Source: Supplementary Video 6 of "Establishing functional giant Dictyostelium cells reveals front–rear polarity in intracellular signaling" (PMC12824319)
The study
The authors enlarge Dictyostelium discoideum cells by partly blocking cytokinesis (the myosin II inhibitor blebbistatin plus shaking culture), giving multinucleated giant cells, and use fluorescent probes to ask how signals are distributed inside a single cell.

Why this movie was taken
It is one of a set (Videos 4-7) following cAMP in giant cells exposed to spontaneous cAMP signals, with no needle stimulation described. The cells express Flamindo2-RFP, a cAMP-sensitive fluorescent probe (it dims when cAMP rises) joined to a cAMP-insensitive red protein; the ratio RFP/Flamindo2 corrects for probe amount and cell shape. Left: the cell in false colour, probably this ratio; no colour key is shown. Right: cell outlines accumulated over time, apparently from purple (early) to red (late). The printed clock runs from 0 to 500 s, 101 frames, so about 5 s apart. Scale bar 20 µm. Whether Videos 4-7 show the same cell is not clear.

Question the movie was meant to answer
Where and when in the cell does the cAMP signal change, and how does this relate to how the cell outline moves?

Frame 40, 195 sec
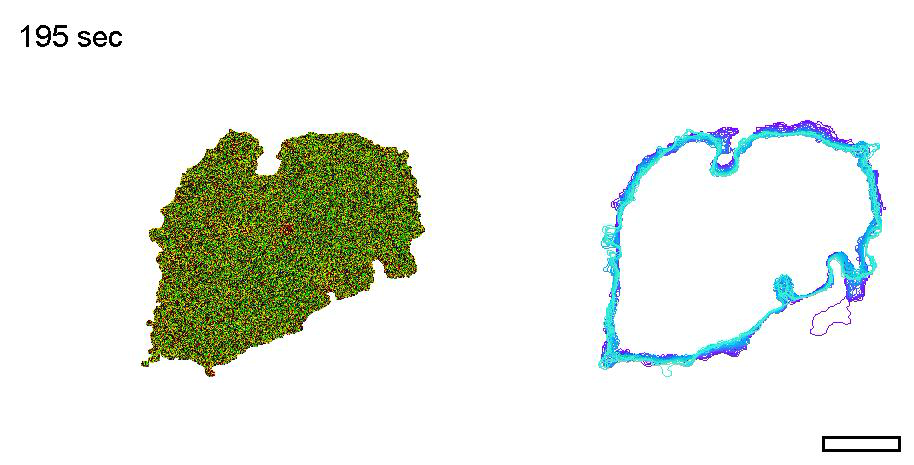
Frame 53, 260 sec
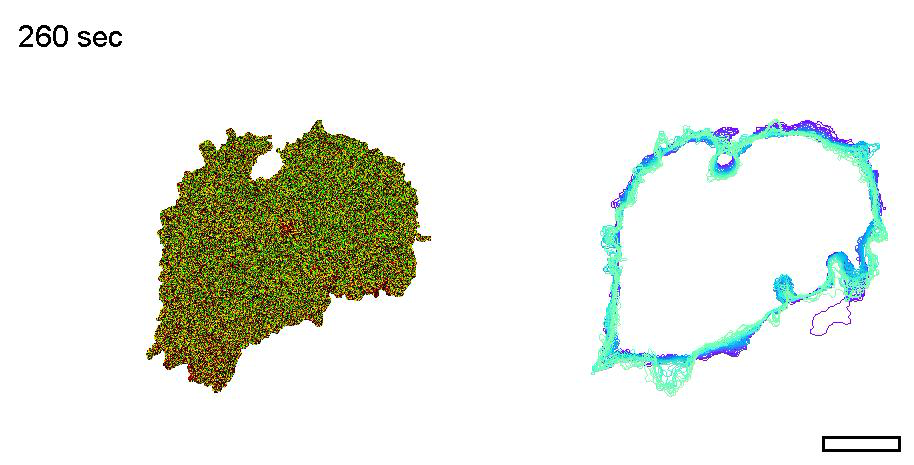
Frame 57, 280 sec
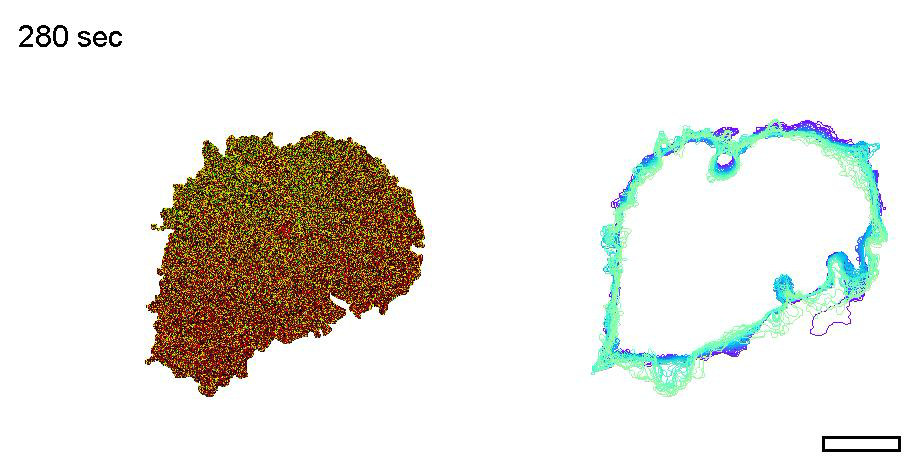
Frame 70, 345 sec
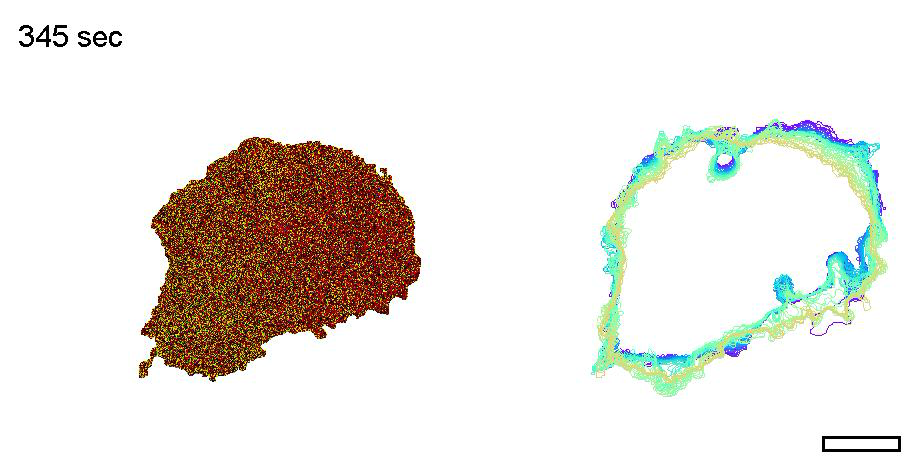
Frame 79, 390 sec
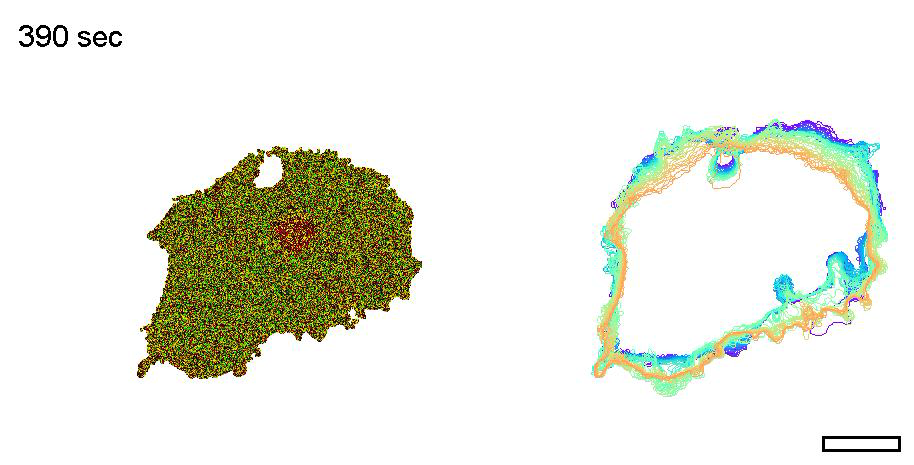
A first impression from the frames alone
The cAMP signal switches on along one axis and off along another, roughly a right angle away. The ratio shift starts at the lower-left lobe and lower margin (about 250-275 s) and reaches the upper left last. Recovery starts along the whole left side (345 s) and ends on the right flank (375-380 s). The upper left rises last but recovers early, so its signal lasts about 70 s against about 90 s on the right flank. One wave passing over a uniform cell with a fixed delay would not do this. Adaptation, phosphodiesterase or secretion may differ across one cytoplasm, or the external stimulus may have ended from a different side. The notes report a similar turn in the previous pulse of this cell (Video 5). A colour key is missing, so calling the shift a cAMP rise is an inference, but the change of direction does not depend on its sign.

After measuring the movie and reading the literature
Cell's cAMP pulse rises and fades along different axes
In one giant Dictyostelium cell the cAMP signal switches on from the bottom upward but switches off from left to right, a turn the authors already measured and drew for this same pulse in their Supplementary Fig. 11c.

A starving Dictyostelium cell answers an outside cAMP pulse by making cAMP and then clearing it. In this one giant cell the two steps run along different lines. I turned the false colour into a red-versus-green index, normalised each spot to its own baseline and peak, and timed half-rise and half-fall. The signal rises from the lower margin upward (96 deg) and falls from left to right (21 deg), a turn of 75 deg (95% range 59 to 89). Interior points without the vacuole, amplitude covariates and a second hue measure leave it nearly unchanged. Duration is about 72 s at the upper left and 91 to 93 s on the right. Two results are less kind: an absolute threshold on the index fits the rise poorly, and recovery time follows local peak height (r 0.76). The observation stands.

Videos 4, 5 and 7 give turns of 41, 65 and 112 deg in the same sense, but they are other pulses of the same cell, so the count is one cell. Other cells differ. In Video 3 the turn is 135 to 175 deg, nearer a reversal, and the paper's S8 and S9 cells look the same. Video 9 rises from both ends and gives no usable angle. The right angle is not general.

The cause is untested. The best reading is that the rise follows where the outside signal arrives and the fall follows another asymmetry. In pulses 2 to 4 the rise stays at 94 to 108 deg while the fall rotates from 36 to -5 deg, and the paper's needle tests separate the two. Pulse 1 weakens this, because my angles and the paper's disagree there. Adaptation, phosphodiesterase and secretion cannot be told apart, and an outside wave ending from another side is not excluded, since neighbours are masked. The first reader's point that one uniform wave with fixed delay would not do this is fair.

None of this is new. Supplementary Fig. 11c analyses this very pulse: increase slope -3.614, decrease slope 0.353, about 86 deg apart, drawn with the migration line. The text explains it by a signal unaligned with established polarity.

One remark remains. The authors say the decrease shifts toward the rear. This cell moves downward, so its rear is the top, yet in Videos 6 and 7 the fall starts at the left, and their own decrease line is far from their migration line. With one cell this is a caution about wording. Raw ratios with neighbours in view would settle it.

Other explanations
1. External wave ends from a different side than it arrived: about 0.3. For: spontaneous stimulation, neighbours masked, one cell only. Against: the rise stays nearly fixed in pulses 2-4 while the fall rotates. Fig. S10a (pulse 1 only) shows fragments below yellowing while those above stay red at 225-230 s; looked at, not measured. Not excluded.
2. Amplitude-driven delay (higher peak, later recovery) as sole cause: about 0.08. For: r 0.76 in Video 6. Against: fall direction kept with peak as covariate (14 deg); the correlation has opposite sign in Video 7 (-0.38).
3. Optical or display artefact (thickness, saturation, vacuole, retracting edge): about 0.05. For: rendered colours, one poor absolute-threshold fit. Against: robust interior fit, a second hue measure and the authors' ratio fits agree.

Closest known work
PMC12824319 (source; text, figures, supplements opened): same cell, same pulse, same two gradients, plotted. Left over: only the local duration map and the remark that the fall starts at the side, not the rear.
PMC5445419 (passages opened): adenylyl cyclase A and its mRNA gather at the rear of polarised cells, with vesicle release there. Same front/rear theme; no intracellular cAMP timing.
PMC10865387 (passages opened): model paper citing posterior cAMP release and receptor adaptation; no rise and fall axes in the passages read.
PMC6345914 and PMC11988041 (seen in search only): population cAMP imaging; phosphodiesterase review.
Six searches gave no other paper with subcellular rise and fall directions.

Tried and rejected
- Absolute threshold on R/(R+G): poor rise fit in Video 6 (R2 0.09, turn -104), also poor in Videos 4 (rise R2 0.28) and 7 (R2 0.01 and 0.04).
- Vacuole or margin as the cause: fit unchanged without them.
- Repeated frames: none.
- Local amplitude as sole cause: not supported, but r 0.76 is reported.
- Videos 4-7 as replicate cells: one cell.
- Videos 3 and 9 fitted on request: Video 3 turn 135 to 175 in size; Video 9 rise not planar, angle not used.
- Video 7 fall: plain fit weak (R2 0.27 at 50%, 0.04 at 70%); only the interior robust fit is good (R2 0.83).

